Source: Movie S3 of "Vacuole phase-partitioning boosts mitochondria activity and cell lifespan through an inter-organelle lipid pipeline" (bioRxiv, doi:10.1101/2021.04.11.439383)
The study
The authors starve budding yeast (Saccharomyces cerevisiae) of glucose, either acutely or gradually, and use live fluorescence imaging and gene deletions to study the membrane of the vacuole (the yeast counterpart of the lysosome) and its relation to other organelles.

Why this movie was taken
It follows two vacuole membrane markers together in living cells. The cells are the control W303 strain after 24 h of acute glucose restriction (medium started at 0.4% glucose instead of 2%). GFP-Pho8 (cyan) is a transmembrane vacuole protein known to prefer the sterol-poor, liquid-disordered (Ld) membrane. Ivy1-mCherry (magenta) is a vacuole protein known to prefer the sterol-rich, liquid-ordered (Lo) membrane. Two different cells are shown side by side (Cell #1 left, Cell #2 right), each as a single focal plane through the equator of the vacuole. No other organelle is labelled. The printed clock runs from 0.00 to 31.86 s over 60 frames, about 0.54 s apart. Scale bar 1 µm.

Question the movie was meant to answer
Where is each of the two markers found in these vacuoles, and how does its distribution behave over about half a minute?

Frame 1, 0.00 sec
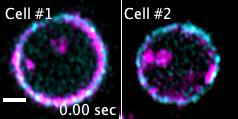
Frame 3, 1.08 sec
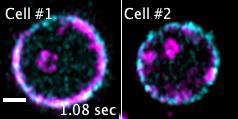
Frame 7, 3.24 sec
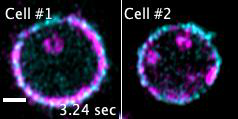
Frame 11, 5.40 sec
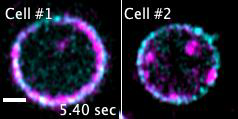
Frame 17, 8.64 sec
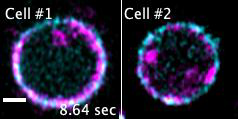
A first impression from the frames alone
Mobile lumenal bodies carry Ivy1 with little Pho8, and tag topology makes real exclusion of Pho8 likelier than acid quenching. Seen: several Ivy1-bright bodies, some resolved as rings with dim centres (Cell #1 frames 52-53, Cell #2 frames 52 and 58), roam the lumen with Pho8 signal near lumen level. The rim, including its Ivy1-rich patch, carries both markers. The bodies are therefore more purely Ivy1 than any large stretch of parent membrane. Established: raft-like microautophagy is known in starved yeast. Pho8 is a type II protein, so an N-terminal GFP faces the cytosol. Inference: after inward budding, both tags would lie inside the vesicle, shielded from the lumen, so quenching by lumenal acid is a weaker explanation than the notes suggest unless the vesicle interior acidifies. The extra purification may occur during budding, beyond the sorting seen on the rim. No budding was seen.

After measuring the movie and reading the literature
Bodies inside yeast vacuoles carry only one marker
In both of the two glucose-starved yeast cells filmed, small roaming bodies inside the vacuole carry one membrane protein (Ivy1) and no detectable amount of another (Pho8), which the source paper already reports, pictures and counts.

Starved yeast take pieces of membrane into their vacuole. The question is whether bodies rich in Ivy1 truly lack Pho8, and whether that says more than the paper does.

What cannot be tested comes first. No budding is seen, nothing marks membrane, droplets or endosomes, no pH control exists, and the other two movies lack the marker pair. Cause is therefore inferred.

What is seen holds in 2 of 2 cells. Both vacuoles contain moving, Ivy1-bright objects, several resolved as rings. Over 37 and 57 isolated views of a few bodies, green matched green at the same place without a body: an excess of 0.6 and 1.0 grey levels against red of 106 and 166. Membrane like the richest rim patch would have given about 47 and 91. Such green, added artificially, was found in only 63% of Cell #1 frames but all Cell #2 frames, so Cell #1 rests on averages.

The bodies are also purer than any resolvable piece of rim. With windows of matched size, none of 0.75 um was as Pho8-poor in either cell. This overturned my cruder comparison. Against simple uptake of visible patches, Ivy1 and Pho8 rise together round Cell #1's rim (r = 0.80), and Cell #2's patch is barely depleted (91 against 100). Yet fine domains interleave in Figs 1D and 2 and Movie S1, and an equatorial slice would blur them. Purification during budding is allowed, not shown.

On quenching, the first reader's topology is sound: both tags would lie inside an intact inward-budded vesicle. A minority of vacuoles do show Pho8 puncta (Fig. 5D). But these vacuoles are acid, vesicles may leak, and GFP-Pho8 is degraded in the lumen near stationary phase. Quenching or cleavage is less likely, not excluded.

The source paper already makes the main claim: intact Ivy1 vesicles with no GFP-Pho8 signal, citing this movie, with rings in Fig. 5C and counts in Fig. 5D. Electron microscopy had shown raft-like domains pinching inward. New here is only a numerical limit and the body/rim comparison.

One rival deserves attention. Ivy1 also sits on endosomes, and the preprint argues that endosome-derived autophagosomes reach the vacuole in this condition. Such bodies could lack Pho8 by origin. I give this 22%, against 60% for uptake of vacuolar Lo membrane.

Verdict: observation confirmed, interpretation partly supported, already in the source paper, low interest.

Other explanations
1. Endosome-derived cargo (autophagic bodies or engulfed endosomes) that had Ivy1 but never had Pho8: about 22%. For: Ivy1-mCherry sits on Vps21-positive and signalling endosomes (PMC11893502; also PMC10978497); the preprint argues that acute GR sends PI3P-rich, endosome-derived autophagosomes to the vacuole and counts more autophagosomes then; Pho8 is known to travel by AP-3 around endosomes (established, not looked up); the bodies are purer than any resolvable rim. Against: Ivy1 on autophagosomes is not shown; rings of about 0.7-0.8 um are large. Untested here.

2. Pho8 was present but its GFP was quenched or cleaved: about 12%. For: quinacrine shows acid vacuoles under acute GR; GFP is more acid-sensitive than mCherry (established); Cell #1's lumen has a green haze; GFP-Pho8 is turned over in the lumen with free GFP released near stationary phase (PMC8176713). Against: both tags face the cytosol, so lie inside an intact inward-budded vesicle (established topology plus inference); Fig. 5D counts some Pho8 puncta, so loss is not universal. Vesicles may acidify or leak; not excluded.

3. Ivy1 clumps without membrane, or an effect of plasmid-borne Ivy1 and Pho8: about 5%. Rings argue against clumps, not against overexpression.

4. Display or channel-lag artefact: about 1%; tested and rejected.

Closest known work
Nearest: the source preprint (opened; 10.1101/2021.04.11.439383): same movie, same finding. Left as new: only a numerical limit on Pho8 and the matched-size body/rim comparison in two cells.
PMC5462540 (passages read): EM of raft-like vacuole domains pinching into lumenal vesicles in stationary phase and nitrogen starvation. Same process; no Ivy1/Pho8 pair, no live imaging of them. It found particle clusters (transmembrane proteins) at the neck and in vesicles, so its vesicles are not free of non-raft protein.
PMC5407857 (passages read): same laboratory, acute GR, droplets on GFP-Pho8-free Lo domains; Ivy1-mCherry only a vacuole marker there.
PMC9927365 (passages read): Vph1 in Ld, Ivy1 in Lo, lipophagy; no Ivy1-only lumenal bodies in passages read.
PMC8176713 (passages read): GFP-Pho8 enters the lumen near stationary phase, ESCRT-dependent, independent of microdomains; opposite cargo.
PMC11893502, PMC10978497 (passages read): Ivy1 on endosomes; basis of the main rival.
PMC8348048 (passages read): review listing Ivy1 as a raft-domain protein.
PMC10533490 (passages read): Ivy1 and vacuole invagination under heat stress; different condition.

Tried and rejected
My own first reading, that small rim spots are nearly as pure as the bodies, was rejected by the ridge-centred, matched-size test. Channel lag hiding a displaced green image: whole-lumen search with injected signal, none found. Low sensitivity: patch-level green recovered in 63% and 100% of frames, so Cell #1 rests on the averages. A small positive green excess in the full body set (6.2 and 2.8) falls to 0.6 and 1.0 in isolated inner bodies with place-matched controls; likely rim spill (inference). Weak deep-lumen red-green correlation (0.098, 0.034): within frame-to-frame spread. No green dip where a body should displace lumenal GFP: the haze may be out-of-focus light, or some residual Pho8 may fill the dip. Repeat in other movies: markers absent.

